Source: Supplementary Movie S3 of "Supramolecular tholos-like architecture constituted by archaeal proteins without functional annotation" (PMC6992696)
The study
The authors examine two proteins from the heat-loving archaeon Pyrococcus furiosus: PbaA, a homolog of proteasome-assembling chaperones, and PF0014, a protein with no known function that was already reported to bind PbaA. They use high-speed atomic force microscopy (HS-AFM), native mass spectrometry, electron microscopy and X-ray and neutron scattering.

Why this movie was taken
It shows PF0014 on its own, without PbaA, for comparison with separate movies of PbaA alone and of the two proteins mixed. The protein was made in E. coli with an N-terminal hexahistidine tag. There are no cells and no fluorescent marker: a tiny tip taps over molecules in buffer lying on APTES-treated mica, at room temperature. Colour is the usual AFM height scale (dark is the flat surface, brighter is taller). Single panel, 23 frames; the printed clock runs from 0 s to 11 s, so about 0.5 s per frame. Scale bar 15 nm.

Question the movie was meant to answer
What size and shape do PF0014 particles have when PbaA is absent, and how do they behave over time on the surface?

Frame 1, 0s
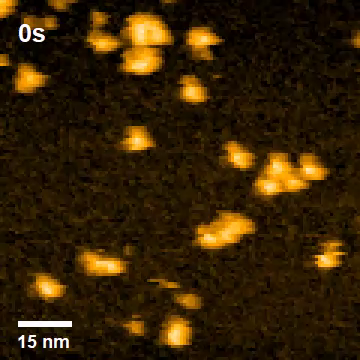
The system is purified PF0014, a protein of unknown function from an archaeon that grows near 100 °C, held on aminosilane-coated mica in buffer. The APTES amines carry positive charge, so PF0014 probably sticks mainly through its acidic patches, weakly enough that some molecules may still move. In earlier work PF0014 was found to bind PbaA, a relative of the chaperones that help build proteasomes. Here PbaA is missing, so the movie probes what PF0014 does by itself: whether it builds a defined oligomer, and whether its particles stay put, move or exchange partners. Room temperature is far below its working range, which may damp its motions.

At the start, PF0014 lies scattered as small compact particles, many about 7–9 nm across, a width that overstates the protein because the tip broadens it. Some particles touch: one group resolves into four or so separate peaks, and other, elongated bodies reach roughly 13–16 nm. No common ring or other repeated large architecture is apparent. The clusters could be specific assemblies or just neighbours crowded together on the surface, and one frame cannot decide. A few faint, thin streaks probably come from PF0014 molecules that moved or were only briefly held while the tip passed.

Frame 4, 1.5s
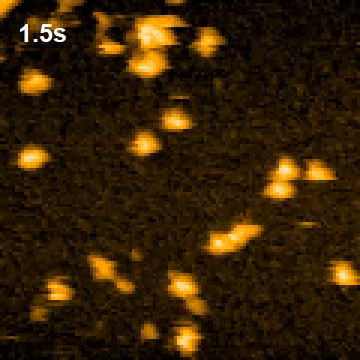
PF0014 particles are exchanging neighbours and leaving or reaching the surface within about half a second, so many of their contacts are weak. In the four-peak group, one particle first shifts from beside the lower member to beside the outlying one, then disappears, leaving a touching pair and a separate single particle. That weakens the idea that the group was a specific four-part assembly. A nearby isolated particle also vanishes between 0.5 and 1 s, while others settle in previously bare places.

Another single particle gains a second lobe by 0.5 s and keeps it at 1 s. By 1.5 s only a compact particle remains, about 7 nm away, probably one partner that moved after the other left, although a fresh arrival could look the same.

The pair and the elongated two-lobed body persist throughout, so some contacts last longer, through either protein bonding or shared surface trapping. Tip taps may speed these departures. The small common shift of the field is stage drift, not protein motion.

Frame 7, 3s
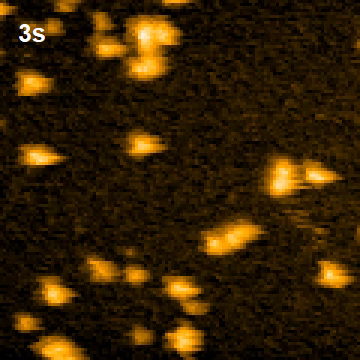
PF0014 keeps leaving and joining the surface, and some departures now go in steps. The upper member of the isolated pair near the middle vanishes between 1.5 and 2 s while its neighbour stays. To the right of the large upper cluster, a tall particle becomes a smaller, lower one by 2 s, still faint at 2.5 s, and is gone by 3 s. Perhaps a small oligomer shed subunits before the rest desorbed, though tilting or replacement by a smaller particle could look the same.

The touching pair tightens instead: its two peaks move closer by 2.5 s and stay so at 3 s, a rearrangement that need not mean true bonding. Two small satellites move away from larger neighbours, while a larger body arrives at the lower edge by 2 s. One left-hand particle turns low and ragged, then compact again, so it was probably rocking on a loose hold or was replaced. The elongated two-lobed body persists.

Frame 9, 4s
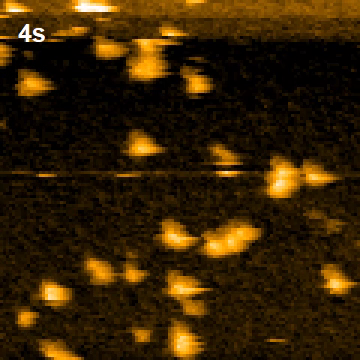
PF0014 keeps exchanging with the surface, and the newest arrivals are held most loosely. A compact particle lands in bare space beside the touching pair by 3.5 s, but at 4 s the tip records only a lower, thin, broken remnant, as if it slid or came loose mid-pass. A new compact particle also sits beside the elongated two-lobed body at 4 s, about 25 nm away. Both are recorded in the same scan, so the newcomer is more likely a separate arrival or a piece shed earlier than the whole displaced molecule.

Of the two upper single particles at the left, the lower one, present through 3.5 s, is gone at 4 s apart from a thin streak. A one-line disturbance in height tracking crosses its lower edge and the base of the remnant, so the tip may have helped dislodge both. In the large upper cluster, the right-hand lobe stretches outward by 3.5 s, and a separate particle then lies below and to its right, possibly a shed partner. The rest of that cluster cannot be judged at 4 s because height tracking was disturbed there.

The touching pair and the two-lobed body persist, so they remain the best candidates for true oligomers, though firmer surface anchoring would also hold them. No common large architecture is forming.

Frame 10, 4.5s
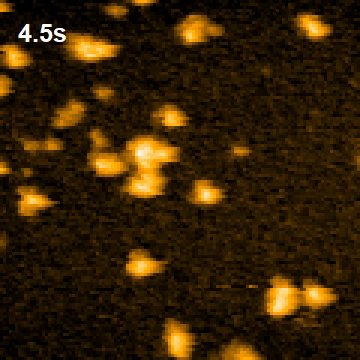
Much of PF0014 holds its place here: the whole field has jumped by roughly 33 nm, so particles lost past the lower edge or newly shown at the top are not departures or arrivals. Once that is allowed for, the touching pair still sits beside its single neighbour, while the broken remnant near it is gone apart from a few thin streaks, which supports a loosely held molecule coming free.

The newcomer beside the elongated body has turned and moved about 3–4 nm away, so that contact was probably chance crowding rather than bonding. The possible partner of the large upper cluster remains separate and is now compact, shifted by about 3 nm. The cluster itself, readable again, still has several distinct touching peaks and no closed ring.

The newly exposed area holds the same mixture of small single particles and a few longer bodies, so the size variation is not peculiar to the first patch. The elongated body is now cut off by the edge, so its integrity cannot be judged.

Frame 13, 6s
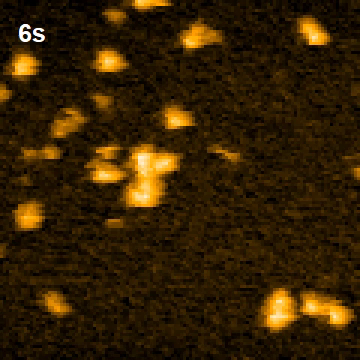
PF0014 is both shedding and gaining contacts, so its particles differ in size partly because loosely held material keeps coming and going. The elongated body near the upper left, about 14 nm long, breaks into streaks at 5 s and settles as a compact particle about 8 nm across by 6 s. Its outline has roughly halved, to that of a typical single particle, without growing taller, so losing a partner fits better than turning upright.

The suspected partner of the large cluster is cut short mid-scan at 5 s. Two low particles lie under the cluster at 5.5 s and only one thin trace at 6 s, perhaps smaller pieces of it. The single particle below the cluster also vanishes by 5.5 s. The one appearing farther left at 6 s is smaller and lower, so it is either a new arrival or that molecule displaced and partly stripped or lying flatter.

In the opposite direction, the touching pair's neighbour shows a streak beside it at 5.5 s, then a clear second lobe. The pair and the large cluster's main peaks persist, so contacts in crowded groups seem to outlast many isolated holds, through either protein bonding or firmer anchoring.

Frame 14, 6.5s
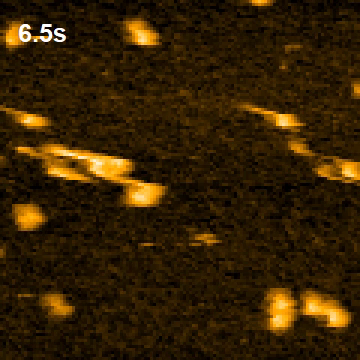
PF0014 largely holds its place here; the surface itself slid sideways under the tip partway through the scan. The upper third lies almost 50 nm off its former position while the lower half is unmoved, so the long slanting bodies between them are sheared particles, not PF0014 unfolding or joining into fibres. They all lean the same way, and the large cluster's two upper peaks can still be traced displaced from its lower one, so the cluster probably remains intact. Losses and arrivals are hard to count above its lower member. One probable loss is the small low particle to the cluster's right, present since 4.5 s and ragged at 6 s, which is not found where the slide should have carried it.

Below that, the record is reliable. The touching pair keeps two distinct peaks, and its neighbour keeps the second lobe it gained by 6 s, so that contact has outlasted many earlier ones. The two left-hand single particles also remain. Meanwhile the thin trace under the cluster is gone, and low, broken streaks appear to its right, probably PF0014 briefly caught or sliding. Tight and loose holding thus coexist, with no larger architecture forming.

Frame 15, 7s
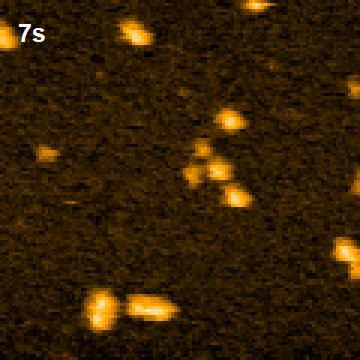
Most PF0014 stays attached here: the surface slide finished, carrying the pattern about 49 nm sideways in all, so the earlier large cluster and left-hand single particles are out of view rather than desorbed. The sheared bodies seen before on the right are now resolved as separate compact particles, confirming that they were not fibres. They form a loose group with visible gaps and no ring. Two are smaller and lower than their neighbours, perhaps fewer subunits or a different lie on the surface.

The touching pair keeps both its peaks and its orientation. Its neighbour also keeps both lobes, but they swing from a diagonal into nearly one line and partly merge, as if a partner pivoted while staying in contact. Because the pair beside it is undistorted, this is probably real motion.

The low streaked material has gone. The small low particle now on the left sits, allowing for the slide, within about 2 nm of the place where a similar one lay from 4.5 to 6 s, although the 6.5 s scan found none there. PF0014 probably came back to, or refilled, a sticky spot on the surface, unless it stayed there and the tip missed it once.

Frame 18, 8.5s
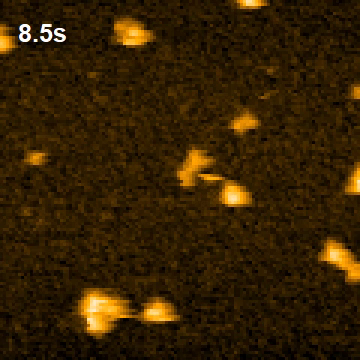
PF0014 is swapping partners while still on the surface, so its contacts can be remade without a molecule first leaving. Beside the touching pair, the two-lobed neighbour opens into two distinct peaks, and by 8 s its inner lobe touches the pair. By 8.5 s that lobe lies against the pair, making a three-lobed body, and the outer lobe is a separate compact particle linked only by a thin streak. The neighbour's internal contact, visible since about 6 s, thus lasted only some 2 s, while the pair's own two peaks persist. The move could be surface diffusion, tip pushing, or real binding to the pair.

In the loose middle group, the two low particles come into contact by 7.5 s and form a short arch with the taller one, which by 8.5 s leaves only a thin streak and has probably desorbed. The particle above turns lower at 8 s and shifts several nanometres, having either lost subunits or settled flatter. No ring closes.

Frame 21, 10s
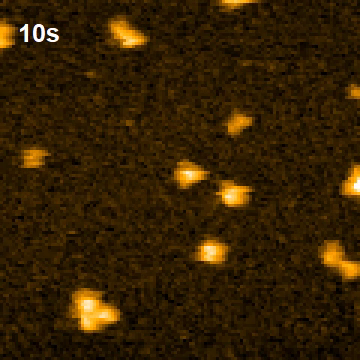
PF0014 holds its new third partner without locking it in place, while loosely held molecules move off beside it. The lobe that joined the touching pair stands out as a tall third peak at 9 s, nearly 8 nm from the pair's centre, then pulls in to about 4 nm by 9.5 s; at 10 s the three peaks form a compact triangle. This new contact has lasted about 1.5 s. It may be a real trimer-like contact or just close packing, and a single example cannot show that three is a preferred number.

The outer particle is gone from its place at 9 s, leaving streaks and a low fragment farther off, and none of these remains at 9.5 s. A compact particle appears in bare space at 9 s and stays, either the displaced molecule or an arrival.

In the middle group, the low arch breaks into streaks, then becomes one taller, compact particle from 9.5 s. The low particles may have merged or stood upright, or been replaced. The lower-right elongated body turns ragged at 9.5 s and shows two lobes again at 10 s, but stands lower than before, so it kept its contact while perhaps losing material or settling flatter.

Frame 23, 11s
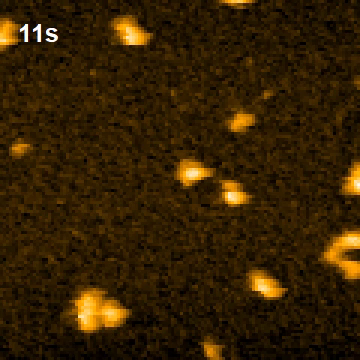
PF0014 is still remaking its contacts, and the trio is loosening. Its third lobe moves about 2 nm outward again, opening a cleft while still touching the pair. A partner that swings in and out like this fits close packing or a flexible contact better than a fixed trimer.

The compact particle below the middle group is gone from its place at 10.5 s, and one of similar size lies about 18 nm away. By 11 s it has shifted about 4 nm more and lengthened. This is probably one molecule hopping and turning, though desorption plus a new landing could look the same. The small left-hand particle, which looked larger only at 10 s, is back to its usual size at 10.5 s and slides about 4 nm by 11 s, so it is loosely held; lasting loss of subunits is not shown. A particle appears at the lower edge.

The two-lobed body at the right edge reshapes into an arm at 10.5 s without growing in outline. By 11 s taller material has joined at the edge and the outline curves around a low centre, so another PF0014 particle has probably reached it. This is the first ring-like outline here, but the edge cuts it off, so joined neighbours remain possible. Across the movie, PF0014 alone shows small, mobile particles with mostly short-lived contacts and no repeated large architecture.

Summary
PF0014, an archaeal protein of unknown function, lay on positively charged mica mostly as small compact particles, probably held by its acidic patches. Many particles stayed put, while others left, arrived or turned within single 0.5 s frames. The four-peak group of 0 s broke up by 1.5 s, leaving a touching pair and a single neighbour. That pair tightened from nearly 6 nm between peaks to 3–4 nm by 2.5 s and remained recognisable to 11 s. The neighbour had gained a lobe by 6 s, then gave one up to the pair by 8.5 s without that lobe clearly leaving the surface. In the resulting trio the third lobe swung out at 9 s, in by 9.5 s and out again by 11 s. Elsewhere an elongated body halved to single-particle size by 6 s, probably losing a partner, and a low arch became a taller particle by 9.5 s, either rearranging or being replaced. The jumps of the whole field at 4.5 s (about 33 nm) and 6.5–7 s (about 49 nm) were movement of the surface relative to the tip. Most contacts therefore looked weak, and a few were durable.

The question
The movie answers this partly. PF0014 alone appears as compact, round to oval particles, many 7–9 nm wide including tip broadening, with a few smaller ones and longer bodies of about 13–16 nm (0, 4 and 6 s). No large architecture repeats; the only ring-like outline is one edge-cut body at 11 s. In the companion movie of PbaA alone, by contrast, many particles are discs or rings about 12 nm across, so PF0014 by itself does not build that form in any regular way. Particles may stay for seconds, but others turn, hop, desorb, land and change neighbours (0–1.5, 6–8.5 and 8.5–11 s). Subunit number cannot be read: tip broadening hides true width, no calibrated height is shown, and touching particles need not be bonded. Tip force and surface trapping also affect the motion.

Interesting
The touching pair kept two peaks, mostly 3–4 nm apart, from 2.5 to 11 s while nearby contacts changed. It could be one stable oligomer, perhaps a dimer, or two firmly anchored particles. Confidence is high that it persisted, low on its makeup. Native mass spectrometry at matched dilution, and AFM of a crosslinked, size-sorted dimer, would test this.

One lobe passed from the neighbour to the pair between about 7.5 and 8.5 s. PF0014 may have a sticky face that PbaA normally covers, although the His-tag or tip pushing could cause this. Confidence is moderate for the transfer, low for the cause. Removing the tag, varying tapping force and salt, and mutating the PbaA-binding face would separate these.

The edge body curved around a low centre by 11 s, once taller material had joined it at the edge. It might be a transient ring or chance neighbours. Confidence is low, from one cropped example. Wider, longer scans and particle averaging would show whether it recurs, and imaging at higher temperature whether warmth favours it.

